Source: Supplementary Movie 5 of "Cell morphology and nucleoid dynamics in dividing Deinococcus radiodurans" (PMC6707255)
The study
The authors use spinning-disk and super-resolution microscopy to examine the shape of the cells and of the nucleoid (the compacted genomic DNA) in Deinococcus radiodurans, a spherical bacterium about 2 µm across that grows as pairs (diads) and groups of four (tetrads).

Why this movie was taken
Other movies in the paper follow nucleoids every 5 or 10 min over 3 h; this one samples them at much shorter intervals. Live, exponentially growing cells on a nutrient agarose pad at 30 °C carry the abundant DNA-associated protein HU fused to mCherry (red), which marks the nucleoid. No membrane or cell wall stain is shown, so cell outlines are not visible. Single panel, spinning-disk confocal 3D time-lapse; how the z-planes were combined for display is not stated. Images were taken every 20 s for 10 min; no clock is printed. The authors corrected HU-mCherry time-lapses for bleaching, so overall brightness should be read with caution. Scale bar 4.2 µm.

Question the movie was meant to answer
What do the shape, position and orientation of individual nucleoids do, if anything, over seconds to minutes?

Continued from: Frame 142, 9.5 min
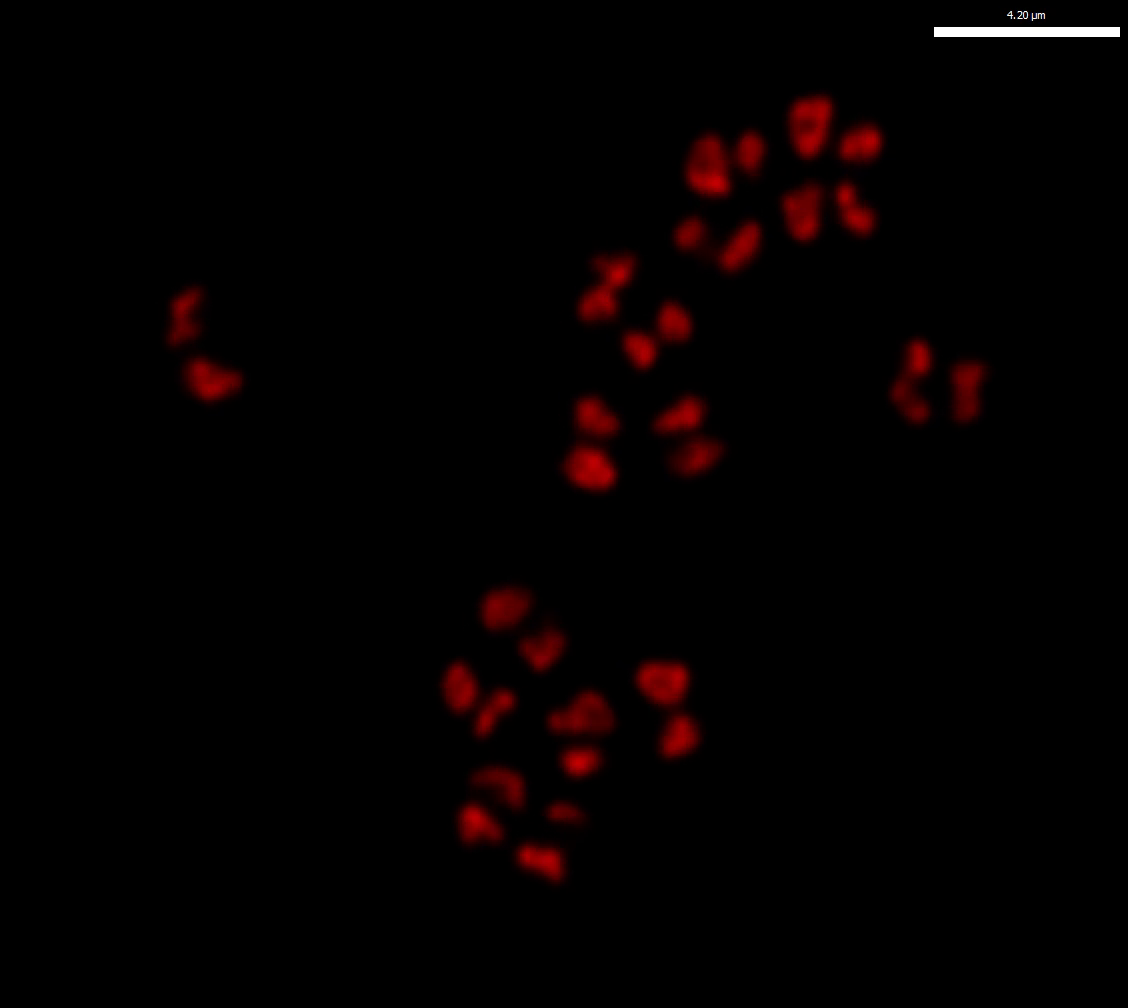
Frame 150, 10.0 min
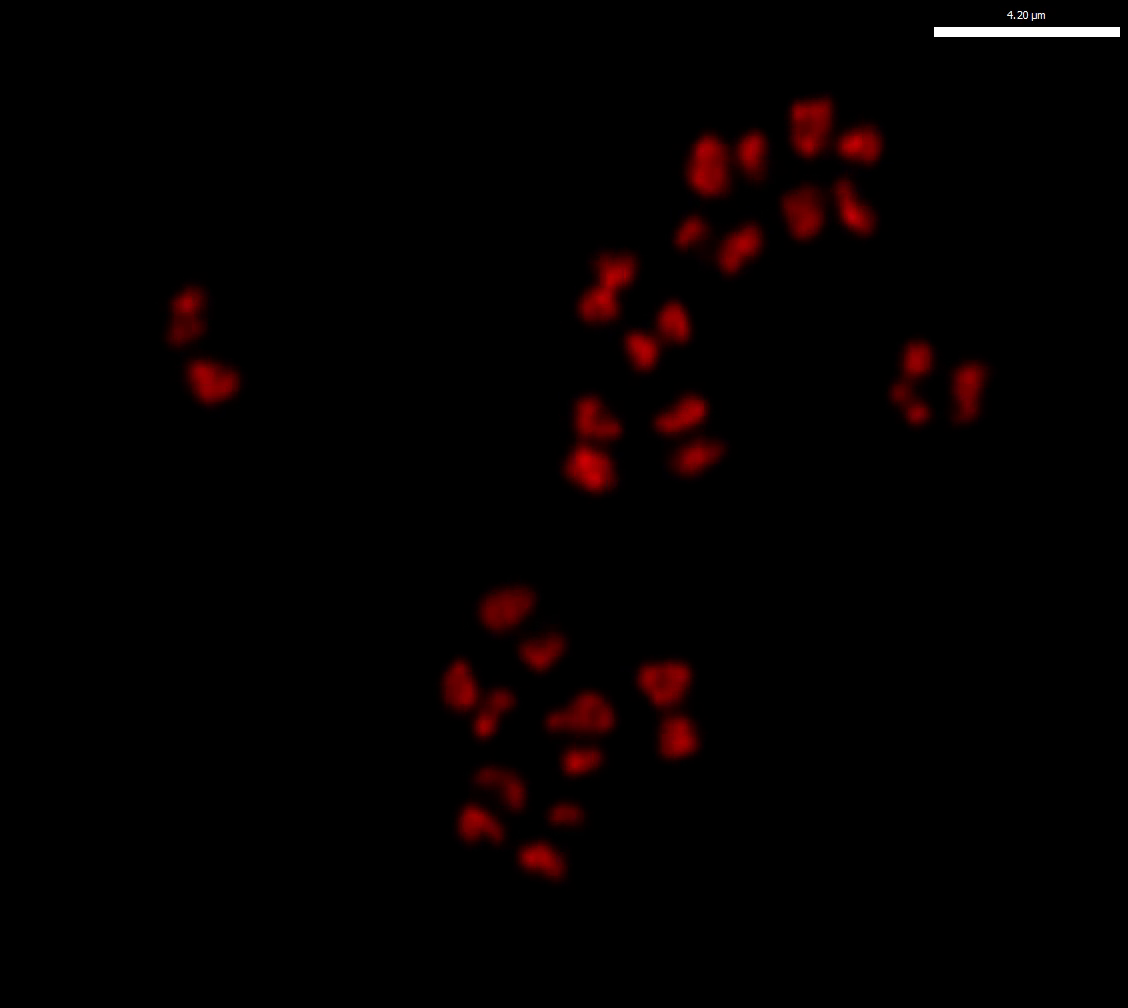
The nucleoids are still refolding at the last time point, and a single step between images, half a minute or less, is enough to open or close a gap. In the upper right tetrad, the L-shaped nucleoid that had pinched into two lobes is continuous again along the same axis. In the lower group a bent rod, already thinned at its middle at 9.5 min, loses signal in one half and looks two-lobed, as it did briefly at 0.5 and 1.6 min. In the upper tetrad the large nucleoid's dim centre fills in, though depth may account for this.

The sinuous nucleoid of the right-hand diad shows its weakest link yet to the upper lobe, about a third of the fainter mass's peak HU signal, and the two beads already forming in its crescent become more distinct. Three masses are hard to fit to a simple two-way segregation, so uneven DNA packing or HU signal is more likely, though slow separation beneath these fluctuations remains possible. The central waisted pair ends as it began, joined.

Nucleoid centres have stayed within about 0.1 µm of their average positions once movement shared by the whole field is removed. The compacted genome is therefore mobile inside its cell, which probably helps keep DNA accessible to replication and transcription.

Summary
In *Deinococcus radiodurans*, several genome copies are packed without an envelope into a compact mass, organised by supercoiling and proteins such as HU. HU-mCherry shows this mass to be mobile. At 0 min the nucleoids appear as rings, arches, rods and lumps among their sisters in diads and tetrads. Within 1.6 min their arms open, fill or fade, and by 3.3–4.4 min near-rings fill in or open into arches. Part of this is not refolding: at 3.3, 4.4, 6.1 and 7.8 min many nucleoids gain or lose signal together, in opposite directions in different cells, as if the imaged depth had shifted. The apparent shrinking and recovery of the lowest tetrad's arch and bar follows that shared change. Images at similar depth still diverge with time, so real reshaping remains. The L-shaped nucleoid of the upper right tetrad pinches at 8.9–9.5 min and is continuous again at 10.0 min, and a bent rod in the lower group pinches repeatedly. In the right-hand diad, a sinuous nucleoid nearly parts by 7.2–7.8 min, partly rejoins by 8.9 min, and shows three masses at 10.0 min. Thermal motion and ATP-driven DNA activity probably drive the fluctuations; in *E. coli*, chromosomal loci lose much of their motion without ATP (PMC6200837). Cell geometry and cycle stage probably set the slower layout. Completed segregation is not established in any cell.

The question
Individual nucleoids change shape between successive images, over tens of seconds to minutes. Their centres stay within about 0.1 µm of their average positions once shared movement is removed. The most elongated nucleoids keep their axes within about 10° throughout; a few less elongated ones, such as the lowest tetrad's arch, turn by 15–20°, which reshaping alone could produce. The movie answers clearly for shape, and partly for position and orientation. Without walls, position within each cell cannot be measured, and rounded nucleoids could rotate unnoticed. Changes in sampled depth mimic some refolding, and the movie does not identify the driving force. Timing is uncertain: 19 distinct images span 10 min by the labels but 6 min at the stated 20 s interval, so rates could be up to about 1.7 times faster.

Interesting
First, the right-hand diad's sinuous nucleoid nearly separates, partly rejoins and thins again (7.2–10.0 min). Its link never falls below about a third of the fainter mass's peak HU signal, whereas the gap between the two sister cells stays at or below 5%. Segregating copies may remain linked by thin DNA, HU may be unevenly distributed, or optical blur may fill a narrow gap. A DNA dye with HU, labelled *ori* and *ter* loci, and longer tracking would test this.

Second, the central group's waisted pair stays in contact throughout although each lobe reshapes, and its junction looks thicker or thinner partly with depth. It could be one segregating nucleoid, DNA crossing a closing septum, or neighbours overlapping in projection; the four-part layout slightly favours two neighbouring cells. In the paper's 3 h movie of the same marker, paired lobes stay close or bridged for more than an hour before they are clearly apart, so ten minutes of contact does not distinguish these. A membrane stain and full z-stacks would decide.

Third, nucleoids in the same tetrad change brightness in opposite directions in the same image, which suggests that sisters lie at different heights and that each image samples them differently. The lowest tetrad's bar also ends about 30% fainter relative to the field than it began. Compaction, bleaching differences or slow drift in depth could each explain this. Volumetric imaging with a fixed reference bead would separate them; comparing cycle stages, and transcription inhibition, could then reveal what controls compaction.

